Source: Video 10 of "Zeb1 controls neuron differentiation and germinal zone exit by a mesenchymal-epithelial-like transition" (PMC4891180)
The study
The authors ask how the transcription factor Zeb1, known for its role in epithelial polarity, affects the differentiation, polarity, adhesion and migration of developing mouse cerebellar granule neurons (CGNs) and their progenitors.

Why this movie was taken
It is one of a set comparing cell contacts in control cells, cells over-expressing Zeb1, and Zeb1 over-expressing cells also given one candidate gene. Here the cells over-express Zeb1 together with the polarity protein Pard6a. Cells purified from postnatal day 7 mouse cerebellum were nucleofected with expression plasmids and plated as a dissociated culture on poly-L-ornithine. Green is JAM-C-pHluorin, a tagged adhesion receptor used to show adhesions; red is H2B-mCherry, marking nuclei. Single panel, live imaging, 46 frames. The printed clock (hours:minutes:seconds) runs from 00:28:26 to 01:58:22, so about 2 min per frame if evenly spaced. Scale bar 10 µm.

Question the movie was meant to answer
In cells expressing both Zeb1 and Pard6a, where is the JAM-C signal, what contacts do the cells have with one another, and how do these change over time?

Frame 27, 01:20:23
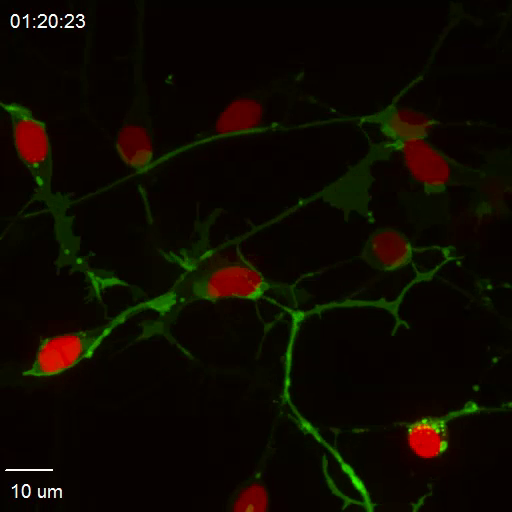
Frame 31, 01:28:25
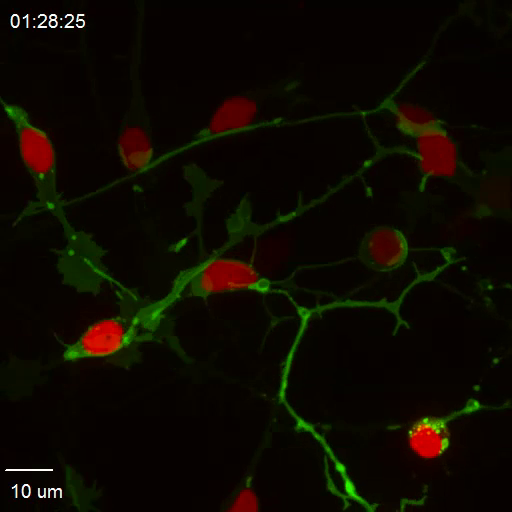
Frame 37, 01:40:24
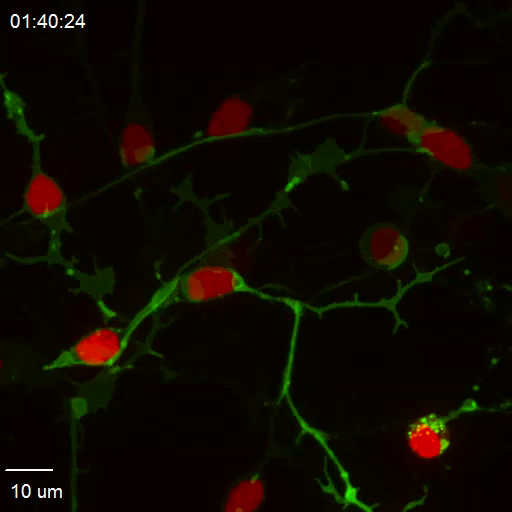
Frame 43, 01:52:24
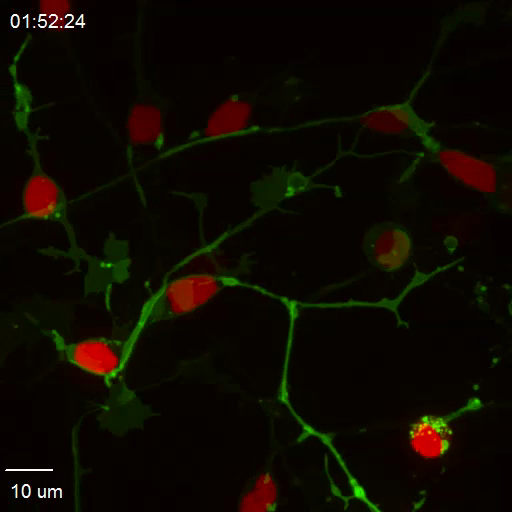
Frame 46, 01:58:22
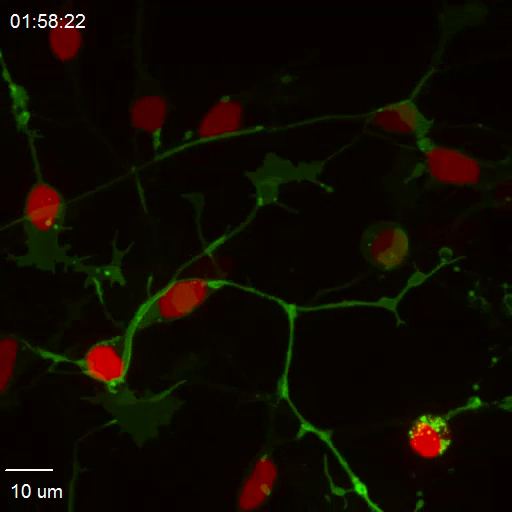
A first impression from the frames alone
One off-plane frame suggests the load-bearing arc cable is lifted off the substrate while other neurites and sheets lie flat. Seen: at 01:44 JAM-C signal drops across the field and is back by 01:46. In that frame the soma rims, part of the central-to-lower-left shaft, the link to the arc, the corner and the arc's upright limb stay visible. The right-hand limb, all sheets and the lower limb almost vanish, although the lower limb holds some of the brightest JAM-C just before and after. Loss is therefore not simply by brightness. Inference: the plane moved upward, or the projection lost its lowest slices, so the surviving strand runs above the substrate between soma-height anchors. That is independent support for a taut suspended cable at the most durable junction.

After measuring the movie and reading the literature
Focus slips hint which neurites run above glass
At 2 of 46 time points in this one movie the imaged volume appears to slip upward; most nerve-cell extensions fade, but a few, including one limb of the bright arc, stay visible both times and so probably run higher, which does not show that the arc is a tight cable hung between cell bodies.

What could not be tested comes first. Without the z-stacks no height was measured, nothing here measures tension, and none of the 4 other JAM-C movies opened has an off-plane frame. All that follows rests on 2 of 46 frames in one field.

The frame the first reader noticed is real and not alone. At 00:54 (frame 14) and 01:44 (frame 39) green falls by about 40% and fine detail by more than half, while red falls about 6%. Frame 14 was not among the stills that reader saw.

Seen: the loss sorts structures. Of 11 traced stretches, 4 keep at least 35% in frame 14 and 3 in frame 39. The upright limb keeps 56% and 42%; the right limb 5% and 3%; the lower limb 6% and 8%, though its first third kept 30% in frame 14. Patches of JAM-C over nuclei vanish while soma rims stay. Overall brightness does not predict survival (correlations -0.02 and 0.09), although the brightest class survives best. A brief upward slip of the imaged volume explains this best, as the first reader proposed.

Inferred: the upright limb runs above the substrate at an intermediate height, in 2 of 2 off frames 50 minutes apart. What happens between is unknown. Parts of the upper neurite survive better, so the arc is not special, and only one of its limbs is high. The link to the central soma, the supposed anchor, keeps 8% in frame 14 and 12% at its middle in frame 39, although 53% at its corner end.

A neurite from the bottom cell joins the limb's lower end in both off frames, and that end splits in two in frames 15-16. A higher neurite bundled with lower ones may be the reason for the height. Against it, strands are not resolved along the limb and the faint continuation to the right-hand cell fades to 7%.

Evidence on tautness is mixed. The limb is straighter than the right limb in 7 of 9 sampled frames from frame 15, but less straight in 4 of 5 before. Its greater sideways movement is shared by strands that were lost in the off frames, so mobility failed as a test. The load-bearing claim is unsupported.

The source paper uses this video only to say that contacts are seen; I opened Figure 7 alone among its figures. Zippered junctions with measured axon tension are known (PMC5478281). What is left is a focus artefact that roughly ranks neurite height in one field.

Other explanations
1. Laser, exposure or encoding dip in green: about 2%. Against: retention from 0.03 to 0.97 within one frame.
2. Tilt or field-dependent defocus: about 10%. Against: kept and lost strands meet at the same corner in both frames. For: the upper neurite's halves differ in frame 39 (0.23, 0.97) and its middle third is lost in frame 14 (0.24), though a sloping neurite would do the same.
3. Real loss of surface JAM-C: under 2%. Recovery within one 2 min step in both events.
4. Upright survives because it is thick or bright: about 12%. For: the brightest skeleton class has median retention 1.0. Against: the lower limb (120 counts, 0.08) and horizontal limb (162 counts, 0.10) are as bright or brighter than the upright (111 and 140).
5. Taut suspended cable anchored at soma height, as proposed: about 15-20%. For: upright kept in 2 of 2 off frames; from frame 15 on it is straighter than the right limb in 7 of 9 sampled in-focus frames, with 1 tie (sag 0.9-3.0 px); the link is partly kept in frame 39, 0.53 at its corner end. Against: link lost in frame 14 (0.08) and 0.12 in its middle in frame 39; right and lower limbs low in 2 of 2; in frames 1-13 the upright is less straight than the right limb in 4 of 5 sampled frames; no force measured.

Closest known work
Nearest opened: PMC5478281 (targeted passages; eLife 2017, axon shaft zippering). Same: three-way junctions of bundled axons, with axon tension, axon-axon adhesion and substrate adhesion in balance, and the condition that a junction not be strongly attached to the substrate. Differs: olfactory axons, tension measured with a force probe, no JAM-C, no height sorting by defocus.
PMC4289176 (targeted passages; same laboratory): same JAM-C-pHluorin probe and microscope in granule neurons, 10 µm 13-section stacks; about soma and leading-process adhesions.
Not opened: PMC6043779 (neurite tension from thermal fluctuations in PC12 cells) and PMC4699001 (short report of zippering).
Left as new: only that in one Zeb1 plus Pard6a field a JAM-C-bright limb appears raised in 2 of 2 off-plane frames while the limbs leaving it are low. That is a small example, not a new kind of behaviour.

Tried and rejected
Sideways mobility as a test of suspension came out against it. The upright moves more than the right limb (median 2.7 against 0.25-0.45 px per step over the movie), but strands lost in the off frames also move: lower limb 2.2 px and link 2.6 px late, lower-left vertical 1.6 px late, horizontal limb 3.3 px early, left oblique 1.2-2.0 px early. Well-kept upper neurite: 1.05-1.4 px over the whole movie. Only the right limb is clearly pinned. Some late tracks of the upper neurite lose the ridge (minimum peak 2-4) and were not used.
Straightness is mixed: less straight than the right limb in 4 of 5 sampled frames up to 13, straighter in 7 of 9 from frame 15. I correct my first draft, which called the two about equal. Straightness does not measure tension.
Brightness as the whole reason for survival: rejected for the lower limbs, with the caveat on the brightest class above.
Searches for suspended neurites gave no closer title or abstract. Checks were failed scripts.

